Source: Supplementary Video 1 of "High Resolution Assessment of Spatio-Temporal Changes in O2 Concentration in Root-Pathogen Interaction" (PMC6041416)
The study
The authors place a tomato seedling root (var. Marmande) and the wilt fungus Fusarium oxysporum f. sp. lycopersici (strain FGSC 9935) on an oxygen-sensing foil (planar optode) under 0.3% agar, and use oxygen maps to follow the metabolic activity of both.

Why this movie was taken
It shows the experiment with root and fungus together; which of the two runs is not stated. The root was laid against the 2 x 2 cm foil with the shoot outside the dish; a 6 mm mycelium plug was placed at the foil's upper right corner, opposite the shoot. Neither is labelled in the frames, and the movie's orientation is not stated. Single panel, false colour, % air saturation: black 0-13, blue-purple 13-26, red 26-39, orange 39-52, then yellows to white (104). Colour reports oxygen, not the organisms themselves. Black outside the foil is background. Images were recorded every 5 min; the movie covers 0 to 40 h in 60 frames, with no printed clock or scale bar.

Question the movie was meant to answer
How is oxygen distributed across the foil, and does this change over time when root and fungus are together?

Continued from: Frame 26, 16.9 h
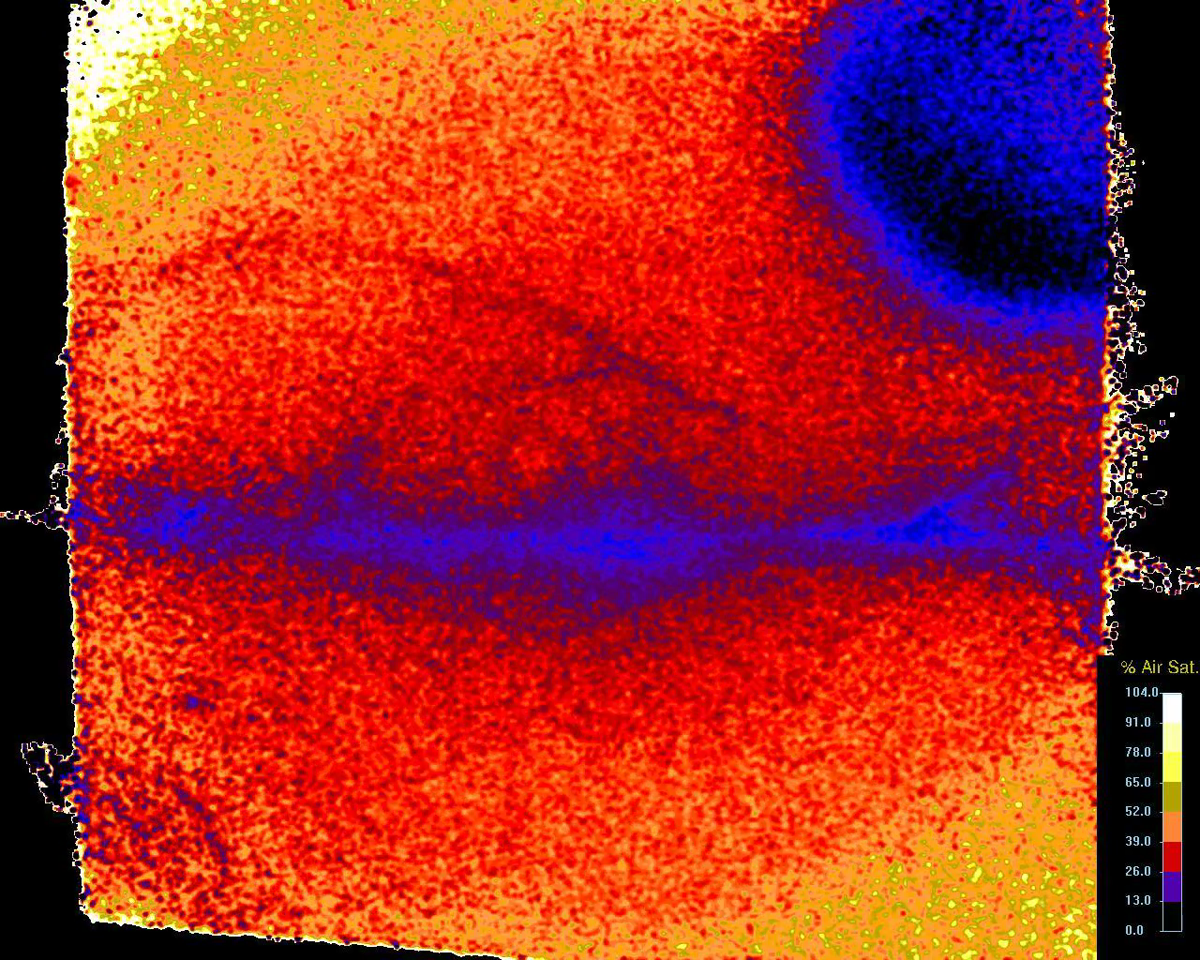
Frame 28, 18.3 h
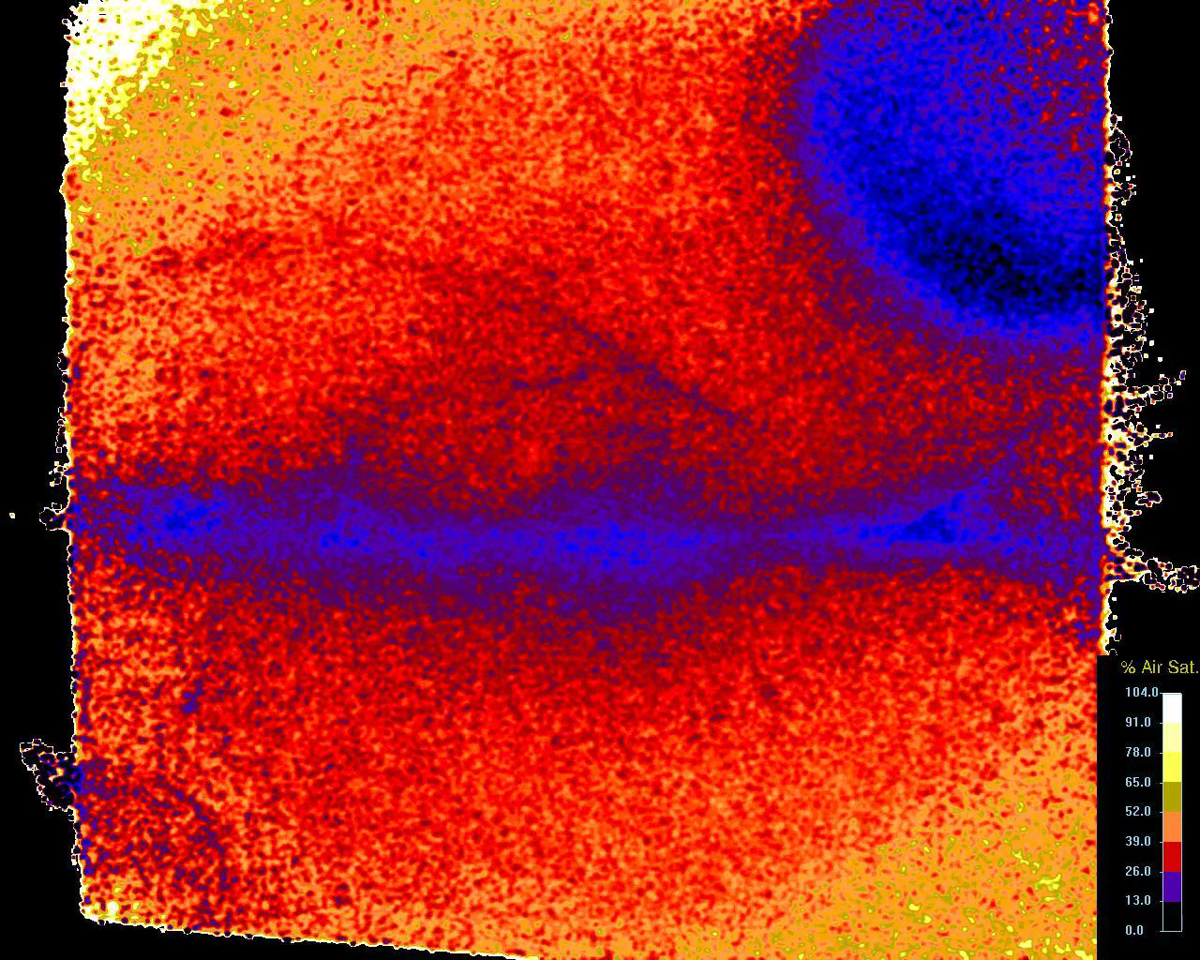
The fungal colony's peak oxygen demand is probably easing while its outer front keeps advancing. The crescent below 13% air saturation erodes from its inner side, leaving only a small, speckled core facing the root by 18.3 h, and the oldest corner now shows flecks above 26%. Meanwhile the depleted zone's outer limit moves outward by a few tenths of a millimetre, still a plausible pace for hyphal extension. Older mycelium probably slows as nutrients run down, so respiration shifts outward; easier resupply could also lift the interior.

The main root remains a strong sink, with its band broadening slightly and its core deepening modestly at the plug-side spur. Agar between spur and fungus falls toward 26%, and patches below that level nearly bridge them along the foil's edge. Two sinks drawing on the same gel could produce this, as could early hyphae too sparse to resolve, so it does not show contact. Falling oxygen here while the fungal interior rises argues against uniform drift.

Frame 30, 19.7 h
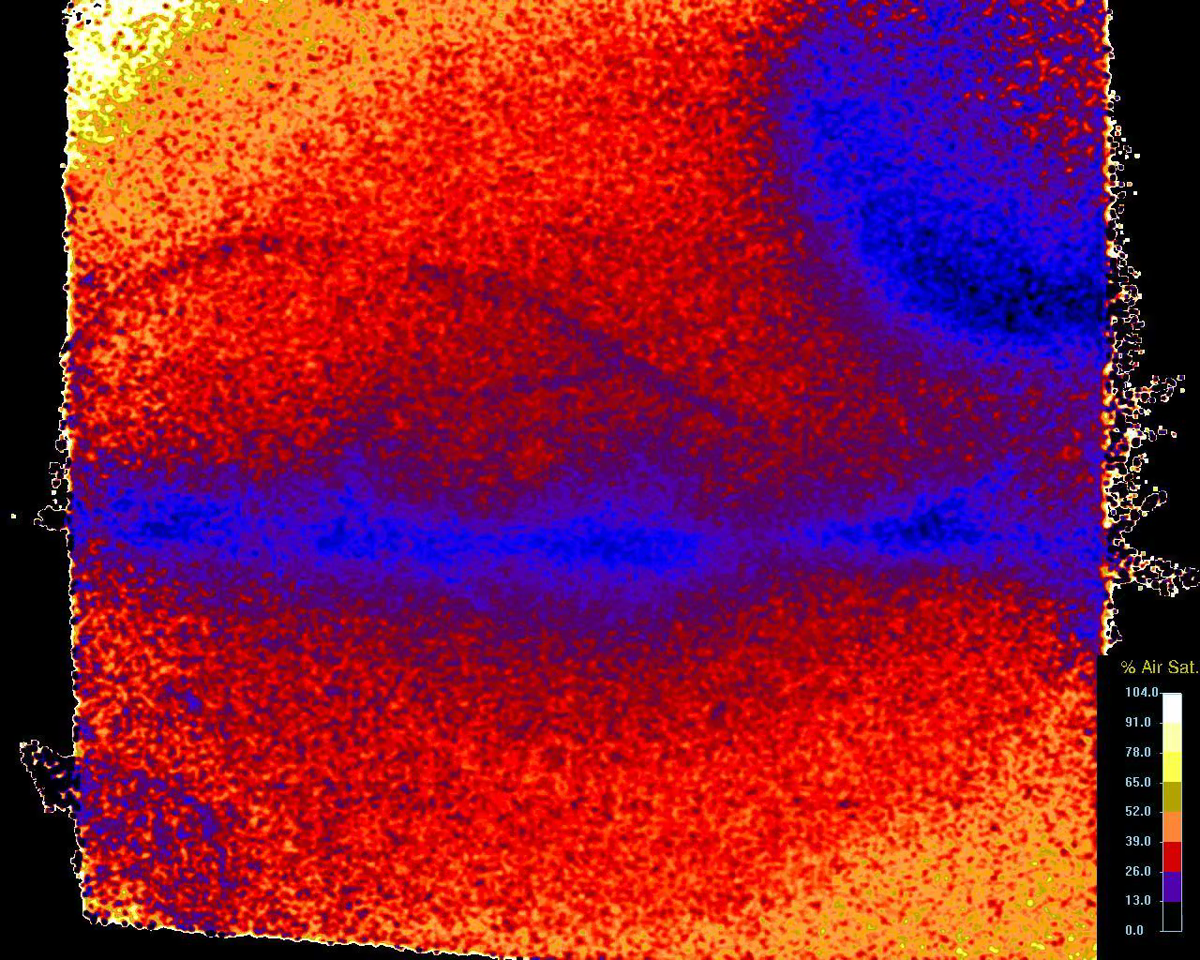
The root and fungus now draw down one shared oxygen pool. Along the foil's edge, agar between the spur and the colony falls mostly to 13-26% air saturation, largely replacing the better-oxygenated gap with a patchy bridge. This gap loses about 5 points while distant agar loses about 3, so the two sinks add locally to a fall that is otherwise general. Overlapping gradients suffice to explain the bridge, so hyphal contact remains unproven.

The main root's band broadens and its cores deepen toward 13%, but its central and far stretches fall by about the same 3 points as the agar well away from it. A rise in root demand, or a response to infection, is therefore not needed. Even the best-oxygenated corner shrinks, which again points to warming, weaker resupply or a changed reading. The arc sharpens into a thin, low-oxygen line, supporting a respiring lateral root.

The fungal crescent shifts 0.3-0.4 mm rootward while the oldest corner recovers further, consistent with respiration moving to younger mycelium. The ring's fainter arm, on the side away from the root, moves outward by slightly more, so the advance is not specific to the root. Falling background oxygen probably exaggerates both shifts, but the recovering interior still argues against uniform drift.

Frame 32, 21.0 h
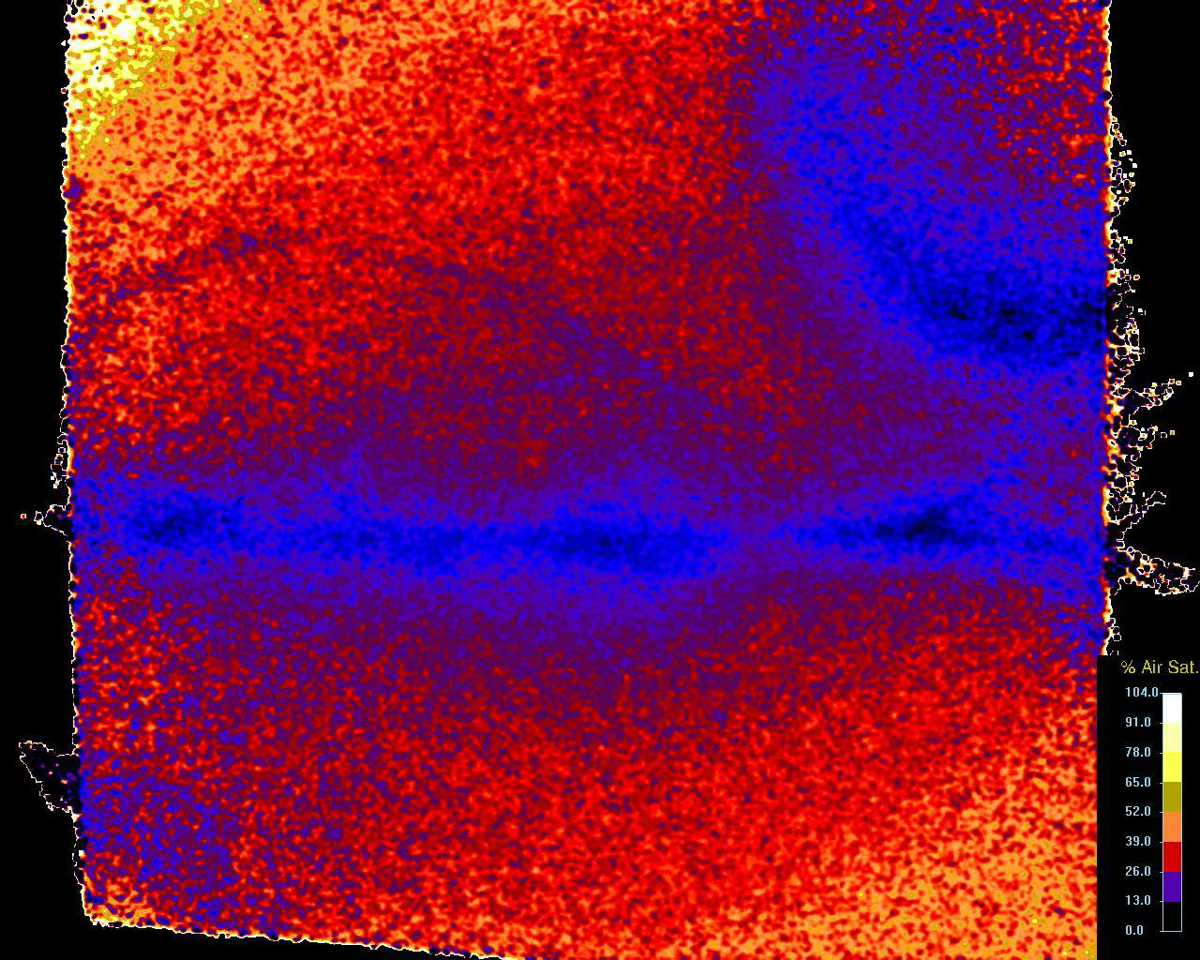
Oxygen keeps falling across the whole shared gel, so neither organism's demand alone explains the change. The main root's low-oxygen cores deepen along its whole length, with the plug-side spur dipping below 13% air saturation, and the bridge between spur and colony becomes nearly continuous at 13-26%. Agar several millimetres from the root loses at least as much as the root itself, about 3-4 points against about 2, so the root is not becoming a stronger sink relative to its surroundings.

The two best-oxygenated corners decline too. They have been falling together with the root since the abrupt drop at 16.9 h, too soon for a diffusing root deficit to have reached them; warming, weaker resupply or a changed reading remain more likely.

The arc blurs because agar between it and the main root falls toward its own level; the probable lateral need not have stopped respiring.

The fungal crescent shifts roughly 0.4 mm rootward while its deepest core shrinks and the oldest corner recovers further. Respiration is thus probably still moving to younger hyphae, although falling background oxygen exaggerates the front's advance. Hyphal contact remains unproven.

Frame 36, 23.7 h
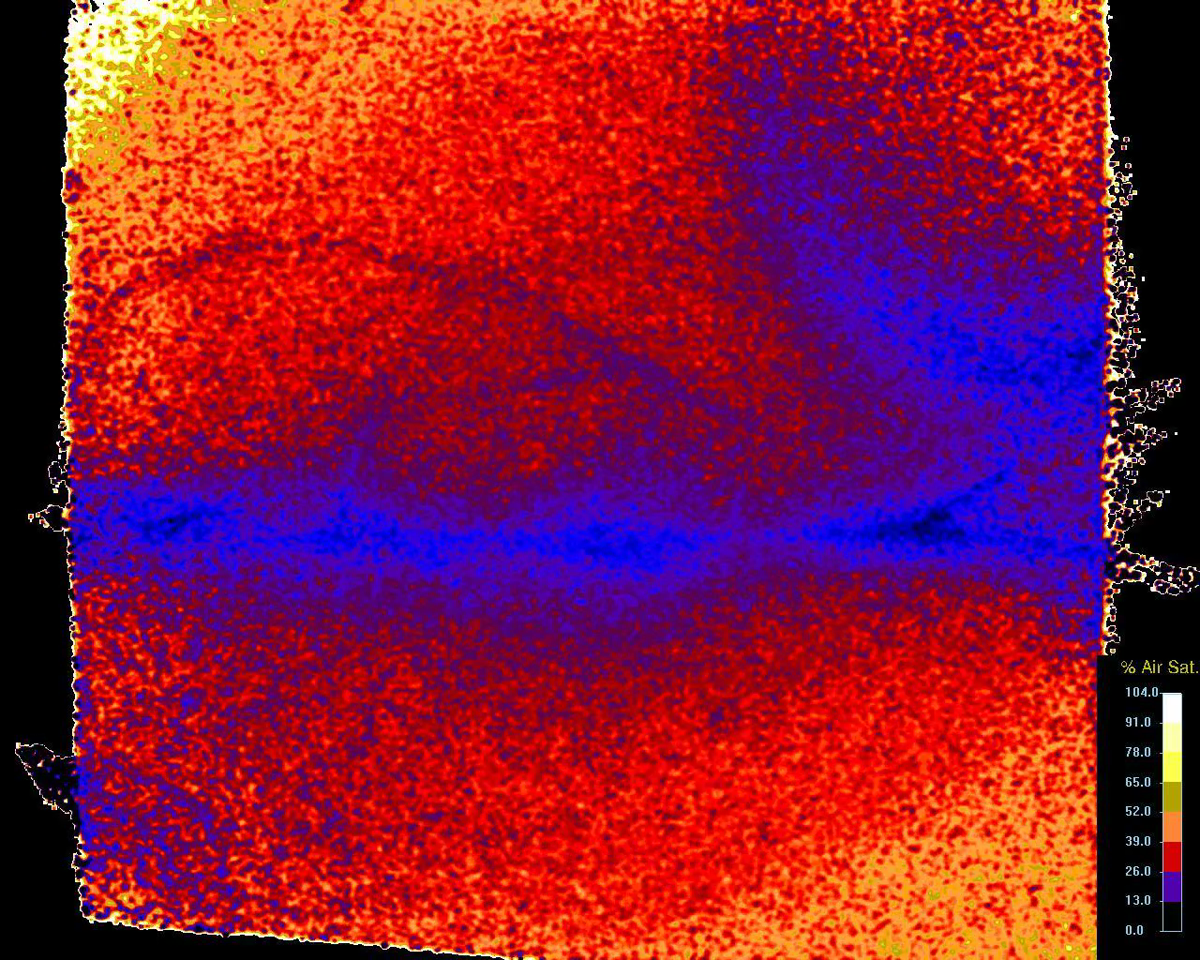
The fungal colony's oxygen demand keeps weakening while its strongest uptake moves closer to the root. The dark crescent loses most of its area below 13% air saturation, and its centre shifts roughly 1 mm rootward in 2.7 h, mostly steadily. Behind it, the oldest corner climbs to about 26-52%, so mycelium there probably respires far less, through nutrient depletion or ageing, although resupply at the foil's edge may help. The ring's other arm, away from the root, moves outward by about 0.9 mm over the same time. Such equal travel suggests a colony expanding radially as its interior shuts down, rather than growth drawn specifically to the root. As the crescent broadens and fades, its movement partly reflects interior recovery, so it is not a direct hyphal growth rate.

The general decline has stopped: the main root and the distant agar now hold nearly level, apart from a small wobble of 1-2 points that affects the whole foil every couple of hours and makes this moment look slightly better oxygenated. The plug-side spur stays near or below 13% and stands out as a thin line pointing toward the colony. This supports a respiring lateral root. The bridge to the colony persists, but hyphal contact cannot be resolved. The arc likewise reappears as a narrow line.

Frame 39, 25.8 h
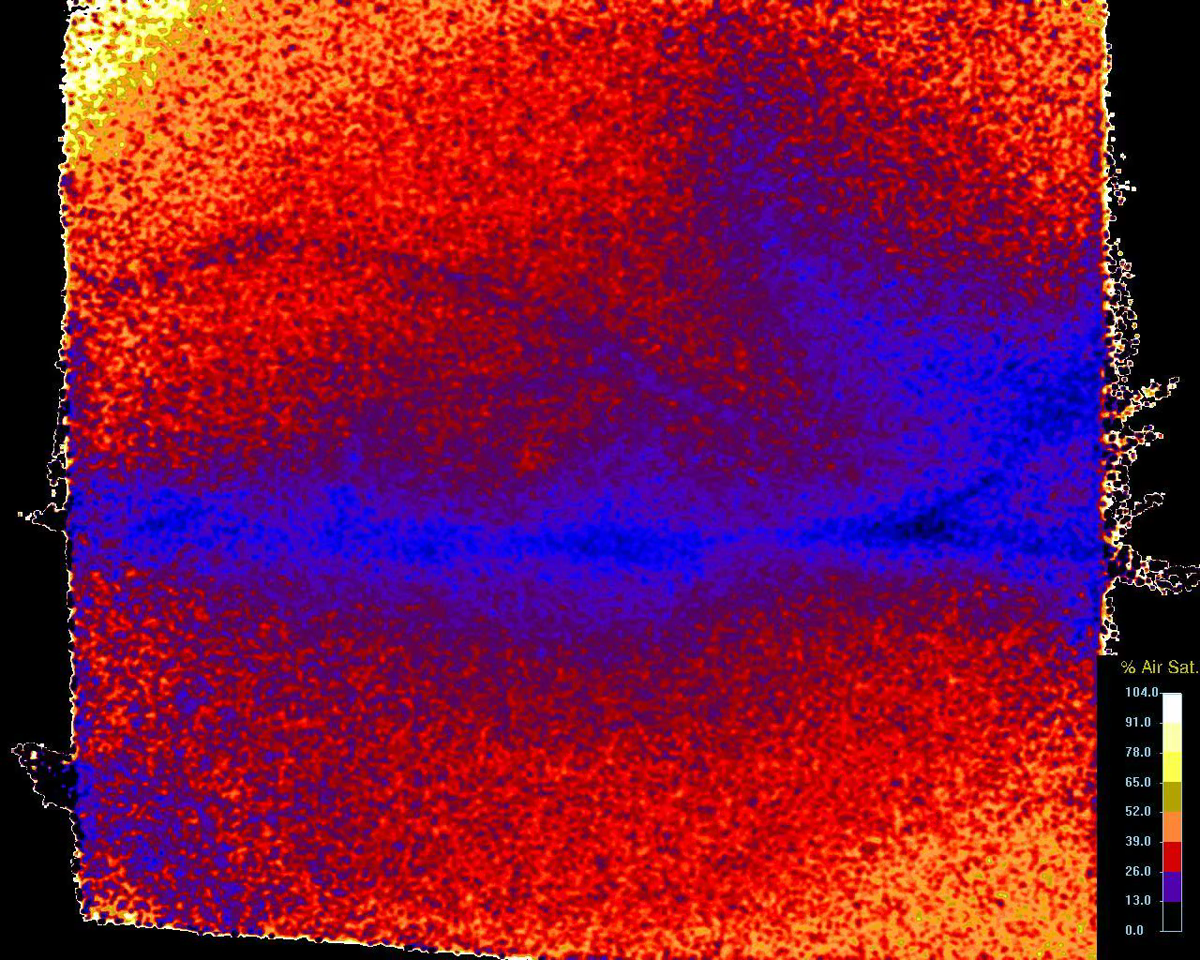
The fungus's zone of strongest respiration keeps moving toward the root and now lies within about 2 mm of the plug-side spur. Its deepest part, along the foil's edge, shifts roughly 0.8-0.9 mm rootward in 2.1 h while the recovered mycelium behind it widens. This patch holds near 13% air saturation. Young hyphae probably respire strongly here, with the root's own uptake adding to the deficit. The ring's arm away from the root is shallower, near 25%, and shifts about half a millimetre where it lies farthest from the root, so the rootward pace of about 0.4 mm per hour is probably boosted by depletion the two organisms share. Over the past 7.5 h, however, both arms have travelled about 2.5 mm, roughly 0.3 mm per hour each, so the map gives no clear evidence that the root attracts the fungus.

The spur keeps its sub-13% base, and its thin line does not visibly lengthen, which weakens the idea of an elongating lateral. Its persistence shows no clear respiratory collapse or burst in the root as the fungal sink approaches. Deep hypoxia now links the two more closely, but oxygen gradients alone cannot establish contact. Along the main root, the core farthest from the fungus shallows while the central stretch remains strongly depleted.

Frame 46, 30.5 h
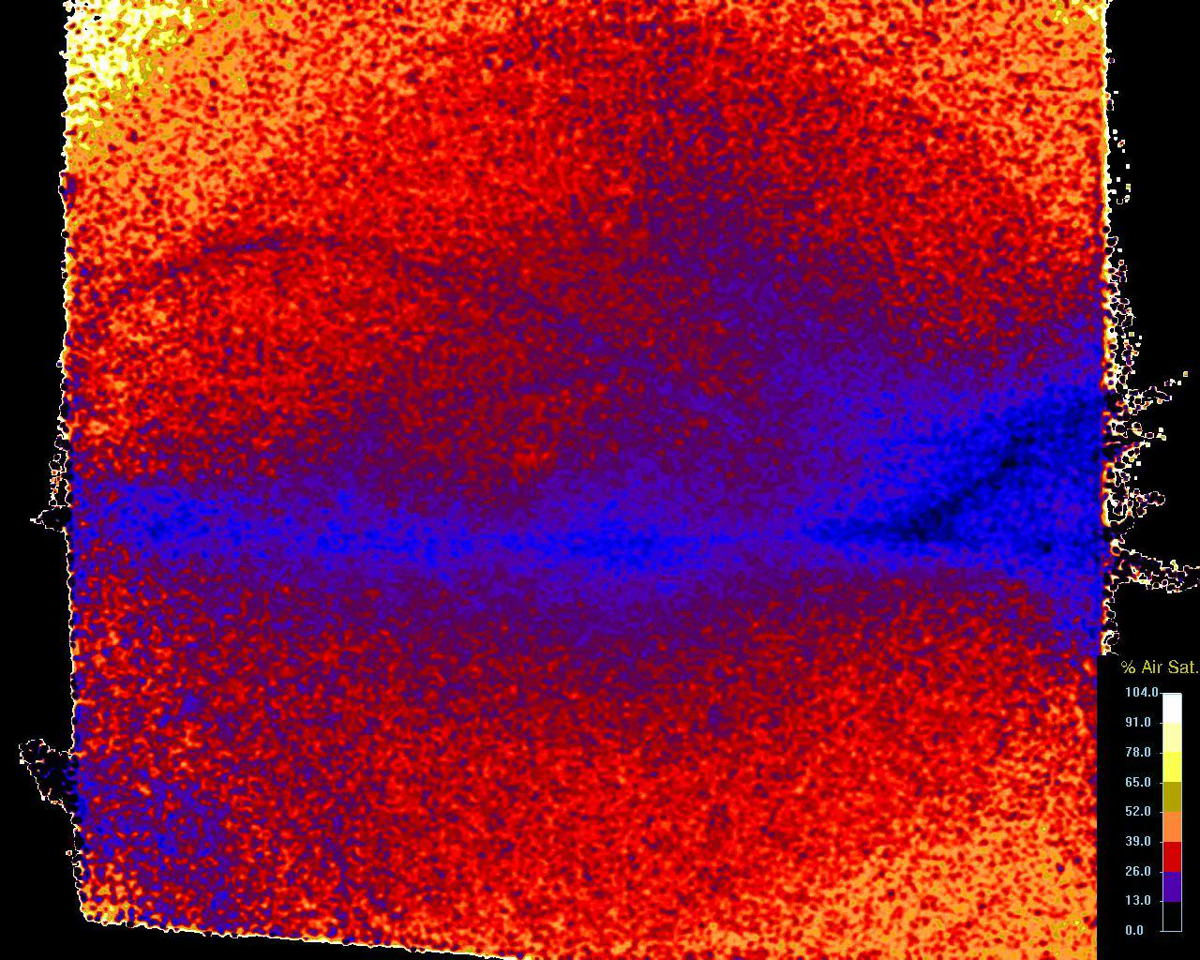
The fungus's zone of strongest oxygen use has now merged with the depleted zone around the plug-side spur. By 27.1 h a thin low-oxygen line joins the spur's base to the fungal patch. By 29.2-29.8 h the two form one wedge with a speckled core below 13% air saturation, and the agar between line and main root deepens too. The line looks longer than in the previous note, probably because the fungal sink lowers oxygen around an existing lateral, though root elongation or hyphae following the root could also contribute.

The main root's central and far stretches grow shallower over the same hours, so this deficit is local. Young hyphae, perhaps fed by root exudates, could be adding their uptake to the root's. Defence-related respiration or an oxidative burst is possible, but oxygen alone cannot separate these or prove contact.

Behind the front, older mycelium keeps recovering. The fainter arm of the fungal ring, away from the root, also shifts outward by roughly 1 mm, consistent with continued colony expansion.

